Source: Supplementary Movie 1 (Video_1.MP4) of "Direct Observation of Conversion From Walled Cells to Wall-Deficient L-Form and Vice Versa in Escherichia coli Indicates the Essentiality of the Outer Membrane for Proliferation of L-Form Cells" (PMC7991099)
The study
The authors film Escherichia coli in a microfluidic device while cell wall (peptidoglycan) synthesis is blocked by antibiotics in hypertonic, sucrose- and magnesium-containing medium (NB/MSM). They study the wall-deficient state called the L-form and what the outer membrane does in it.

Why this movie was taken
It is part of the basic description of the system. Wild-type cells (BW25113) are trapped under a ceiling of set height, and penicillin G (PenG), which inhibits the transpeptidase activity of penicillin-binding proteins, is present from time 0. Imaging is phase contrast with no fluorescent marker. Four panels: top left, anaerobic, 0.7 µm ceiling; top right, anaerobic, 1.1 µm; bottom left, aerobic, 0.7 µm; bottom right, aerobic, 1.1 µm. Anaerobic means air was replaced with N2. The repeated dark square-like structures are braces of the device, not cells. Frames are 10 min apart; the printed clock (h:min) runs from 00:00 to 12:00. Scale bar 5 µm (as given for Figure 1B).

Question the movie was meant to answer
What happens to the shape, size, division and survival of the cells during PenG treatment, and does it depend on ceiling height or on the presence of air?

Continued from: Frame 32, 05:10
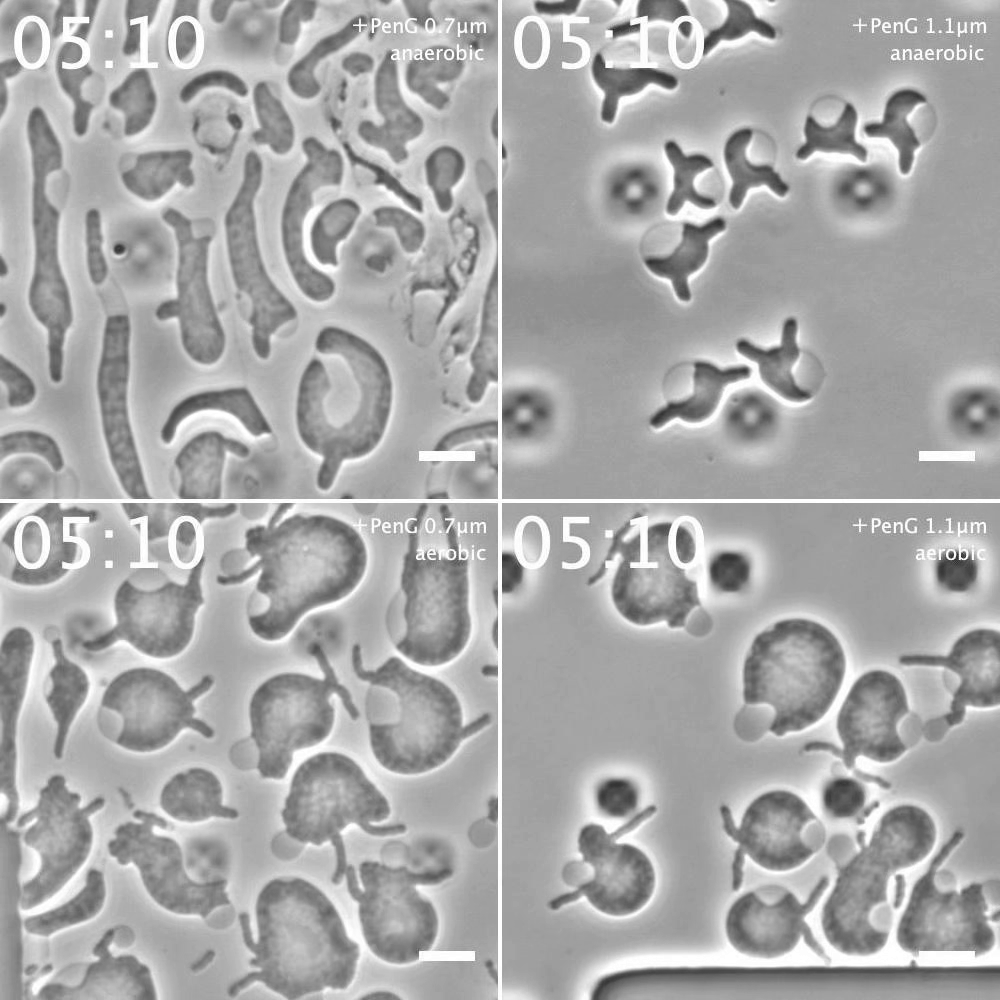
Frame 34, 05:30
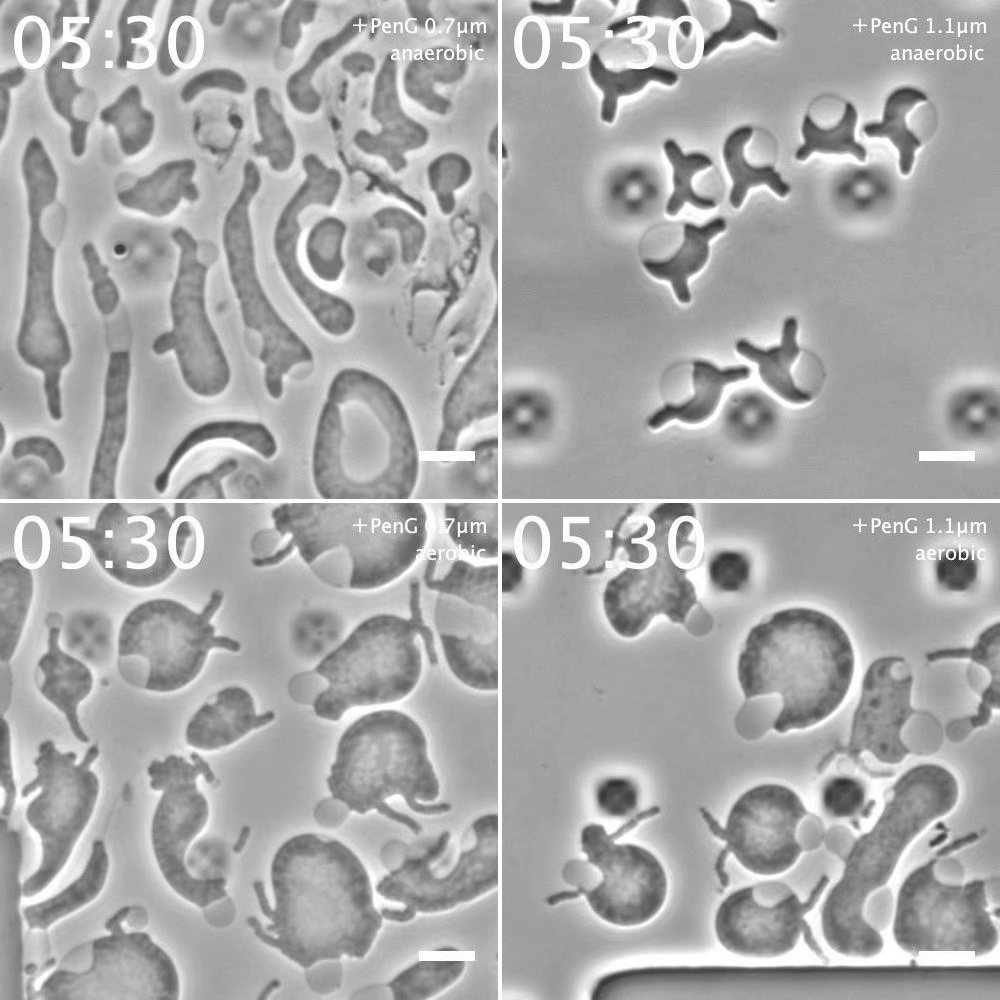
The membranes now fail in two ways: the cytoplasmic body folds around periplasm, or it lyses. Under 1.1 µm with air, one oval cell that was swelling and paling at 05:20 is by 05:30 a shrunken, angular, granular grey body, so its cytoplasmic membrane probably ruptured and soluble contents escaped. Its outer-membrane bleb persists and even widens, so the outer membrane did not collapse with it; in Deinococcus spheroplasts, too, the outer membrane withstands osmotic stress that breaks the inner one (PMC7582836). The large neighbour meanwhile grows from about 9 to 10 µm, so death here is individual.

Under 0.7 µm without air, the C-shaped cell's cavity becomes nearly enclosed by cytoplasm, strengthening the view that infolded periplasm produces vacuole-like spaces. An aerobic cell under 0.7 µm does the same: its bay spreads into a pale band between two dense regions, so infolding needs no absence of air.

The lobed cell near the wall loses its neck and becomes a smooth sausage, so that constriction was reversible, not division. The split filament keeps its bridged gap. Anaerobic cells under 1.1 µm widen their blebs to about 4.5 µm while staying dense and whole.

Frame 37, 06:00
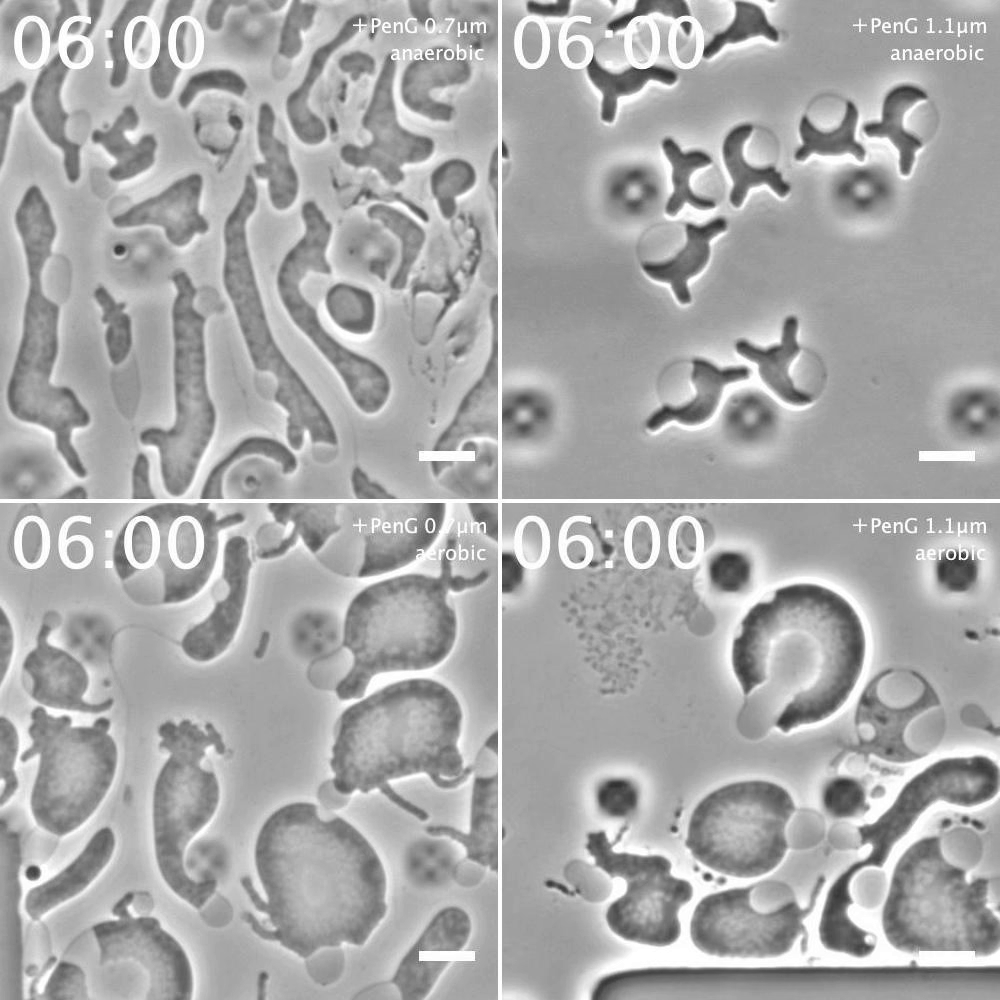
The infolded periplasm can now be traced directly to the outer bleb. In the largest aerobic cell under 1.1 µm, the bleb extends inward from 05:40 and by 06:00 ends in a rounded cavity, leaving a keyhole-shaped pale space enclosed by cytoplasm. This strongly supports a periplasmic origin for such vacuoles, and the cell still grows to nearly 12 µm. Nearby, a lobed cell contracts through 05:50, then is a cloud of granules by 06:00, probably ruptured membranes and cytoplasmic remnants; only its bleb is recognisable. The lysed oval cell swells into a round ghost with several pale compartments, and the sausage-shaped cell draws out to a thin neck, without clear separation.

Under 0.7 µm with air, an oval cell narrows and roughly doubles in length while trailing a fine tether, so pulling probably adds to any growth. Without air, the split filament's halves move apart and their tube tapers to a thread, favouring mechanical separation. Anaerobic cells under 1.1 µm are now dense half-moons and crescents around round blebs about 4 µm wide, with none lost, so envelope expansion continues slowly where cytoplasmic growth has nearly stopped.

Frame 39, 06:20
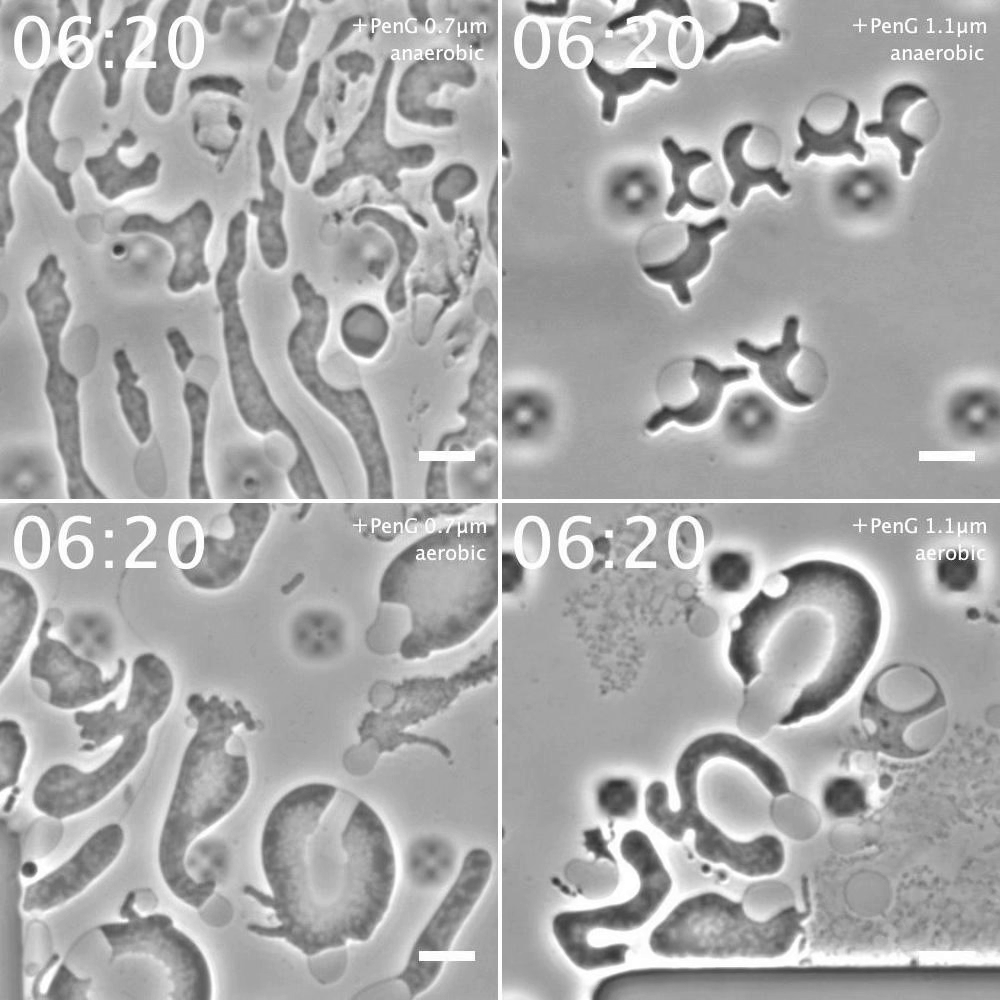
The aerobic cells are now splitting between two fates, infolding and lysis, and both run too fast for growth to drive them. Under 1.1 µm, an oval cell only notched beside its bleb at 06:10 is by 06:20 a dense cytoplasmic ring around a pale oval cavity facing that bleb. The bleb does not empty to fill it, so medium probably enters through the porin-permeable outer membrane while surplus cytoplasmic membrane folds in. A large cell under 0.7 µm develops its own keyhole cavity. Under each aerobic ceiling, one broad cell becomes a thin, bent tube, still phase-dark.

The sausage-shaped cell and its large neighbour burst by 06:10, leaving a granular carpet with intact pale vesicles. Two adjacent losses could reflect a shared trigger, so deaths may not all be independent. Under 0.7 µm, one cell contracts first, then turns granular, its bleb surviving.

Without air, crowded cells thin and stretch, and one shows a cytoplasmic gap beside its bleb, probably another split within one envelope. Anaerobic cells under 1.1 µm stay dense and barely grow, but their blebs keep widening.

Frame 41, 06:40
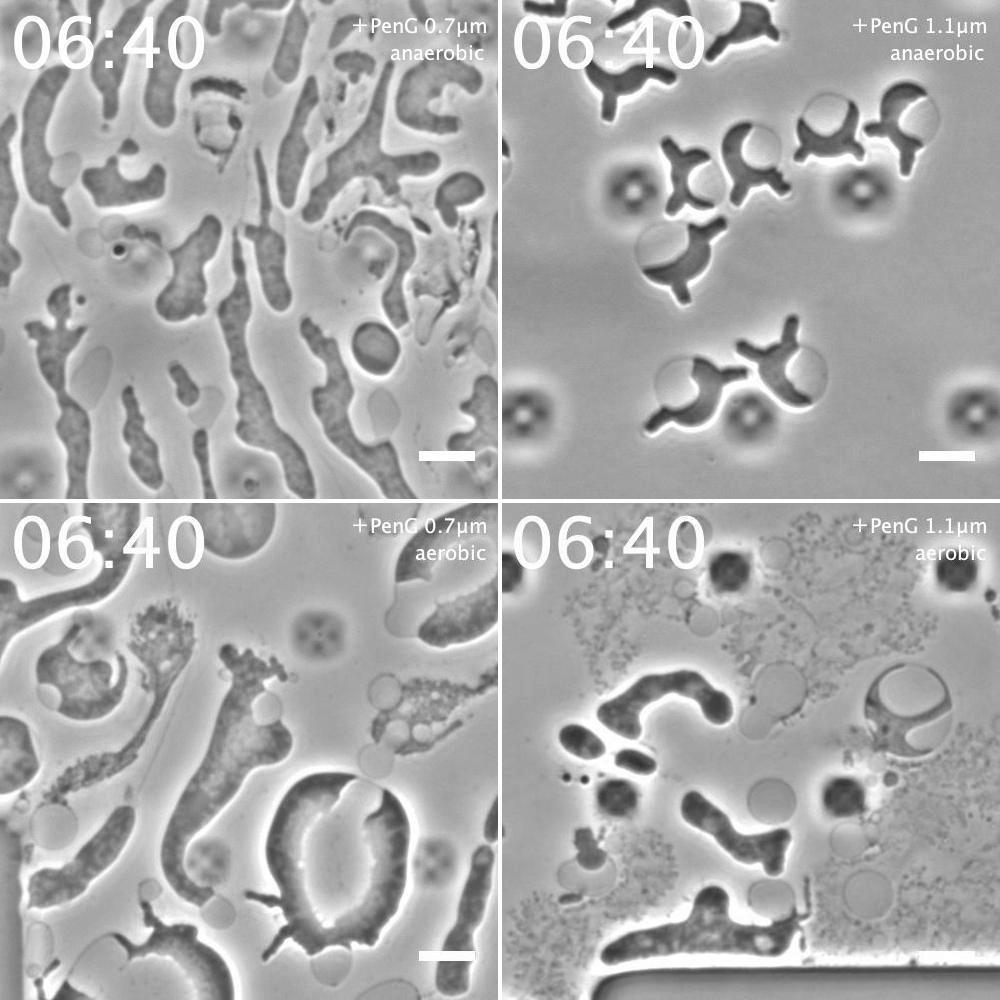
An aerobic cell has now multiplied by fragmentation, without a septum. Under 1.1 µm, the infolded ring breaks by 06:30 into three phase-dark pieces, and the smallest is two short bodies by 06:40. All four stay dense, so their membranes probably resealed. Infolding had left the cytoplasm as a thin, unstable tube, which probably broke under surface tension or drag, although a role for FtsZ cannot be excluded. The bleb remains as a separate pale vesicle; whether the fragments can grow is unknown.

The same infolding can also end in death. The largest neighbour becomes darker and deeply scalloped at 06:30, then granular by 06:40, with pale vesicles surviving; water loss and condensation probably preceded rupture. Under 0.7 µm, the keyhole cell darkens as its cavity widens, perhaps entering the same path. One bent tube lyses under each aerobic ceiling.

Without air, low-ceiling cells become lumpier at their tips. Those under 1.1 µm also fold around widening blebs, now about 5 µm across, but slowly and without breaking or dying.

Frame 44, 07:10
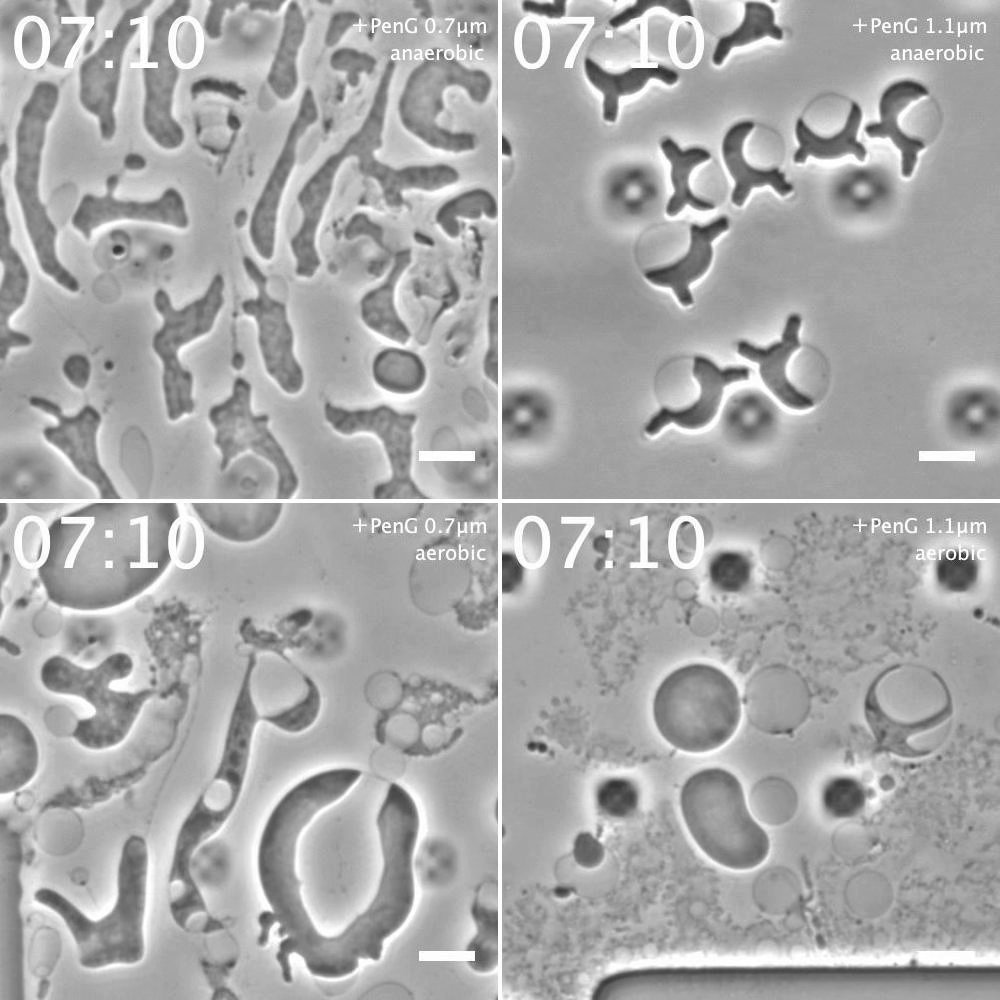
Aerobic cells can recover from the dense, thin, contracted state. Under 1.1 µm, the curved fragment becomes a smooth, paler sphere nearly 8 µm wide by 06:50, and its tubular neighbour rounds into a bean. This is too fast for growth; probably water re-entered, diluting the cytoplasm, while membrane tension rounded the body. Of the two smallest fragments, only one round body remains at 06:50, and granules replace it by 07:00. The lobed cell by the wall also lyses, so fragmentation does not guarantee viable progeny.

Under 0.7 µm, the darkened keyhole cell survives: its cavity widens and its scalloped inner edge smooths, so condensation need not lead straight to rupture. The sausage-like cell beside it pinches off a round cytoplasmic body, which becomes a crescent around the enlarging bleb by 07:10, while the main body gains pale vacuoles.

Without air, one thin low-ceiling tail breaks into beads on a thread, consistent with stretching and surface tension. The taller-ceiling cells keep their positions and density while their blebs slowly widen.

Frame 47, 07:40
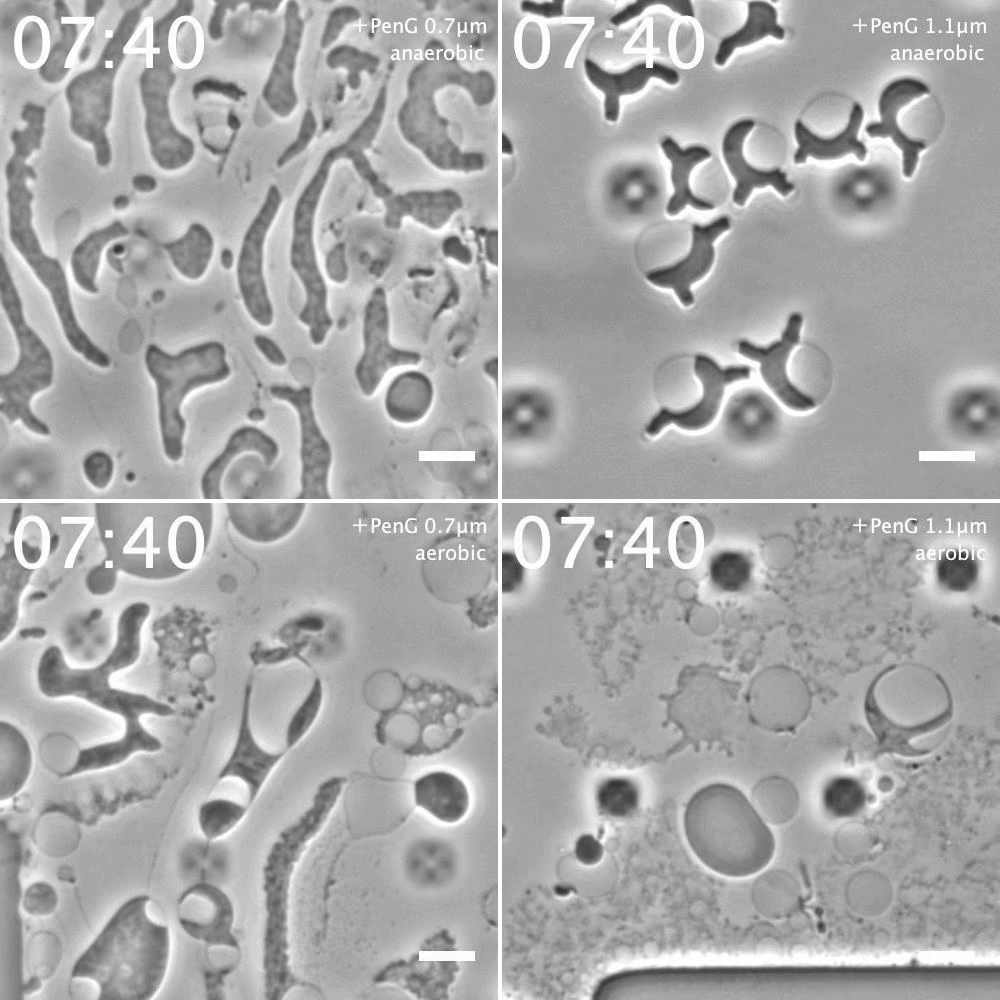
The infolded cytoplasm again multiplies by breaking, and its fragments die separately. Under 0.7 µm with air, the keyhole cell's thin limb snaps by 07:20, leaving two dense lobes bridged by a fine membrane, and by 07:30 the rest parts too, giving three dense pieces. By 07:40 the long arc and the lower piece are granular, probably lysed, while the upper piece stays dense and rounded beside its bleb. Its survival implies its inner membrane resealed; the outline closing off its bleb suggests the outer membrane may be partitioned too.

Under 1.1 µm, the recovered sphere is a ragged ghost by 07:30, so its recovery was at best brief, and the keyhole cell's survival only temporary. The neighbouring bean fills out to a broad oval by 07:20. Under 0.7 µm the V-shaped cell also fills out, whereas the lobed one thins into branches.

Without air, a low-ceiling cell wraps around a brace and its two lobes appear to part, probably by drag. The taller-ceiling cells remain intact as deepening crescents around their blebs.

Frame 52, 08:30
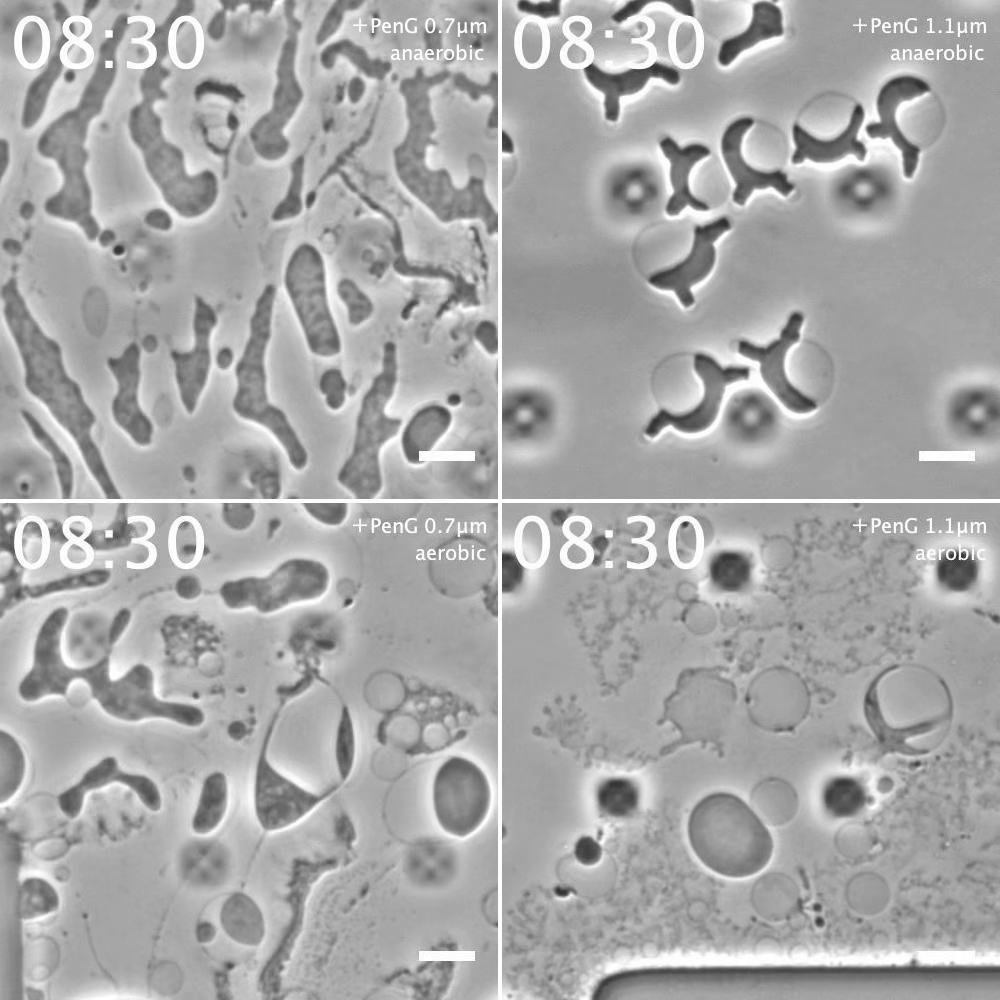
The soft cells keep multiplying by breaking, and more fragments survive than the last interval suggested. Under 0.7 µm with air, the branched cell sheds its lower arm by 07:50, which becomes two pieces by 08:00; both stay phase-dark to 08:30. Its upper arm thins and parts as well by 08:20, leaving a dense body with a smaller bead on a thread, as expected of a stretched tube. The dense fragment beside its bleb swells steadily from about 4.5 to 7 µm long while paling, so water uptake probably contributes, perhaps with growth.

Infolding can also reverse: the vacuolated sausage-like cell's lower pale gap shrinks until its dense lobe merges with the body, probably by rejoining of cytoplasm never fully severed. Its main cavity widens meanwhile, leaving the shed crescent as a thin sliver at its edge.

Without air, the lobes parted at the brace drift away intact. A stretched cell snaps at its thinned ends by 08:20, and its middle recoils into a smooth sausage, supporting tension-driven scission. Its branched neighbour collapses to a ragged strand by 08:00, probably lysed.

Under 1.1 µm, anaerobic cells stay dense as their blebs slowly widen. The aerobic bean shrinks by about a tenth, as if losing water, among ghosts.

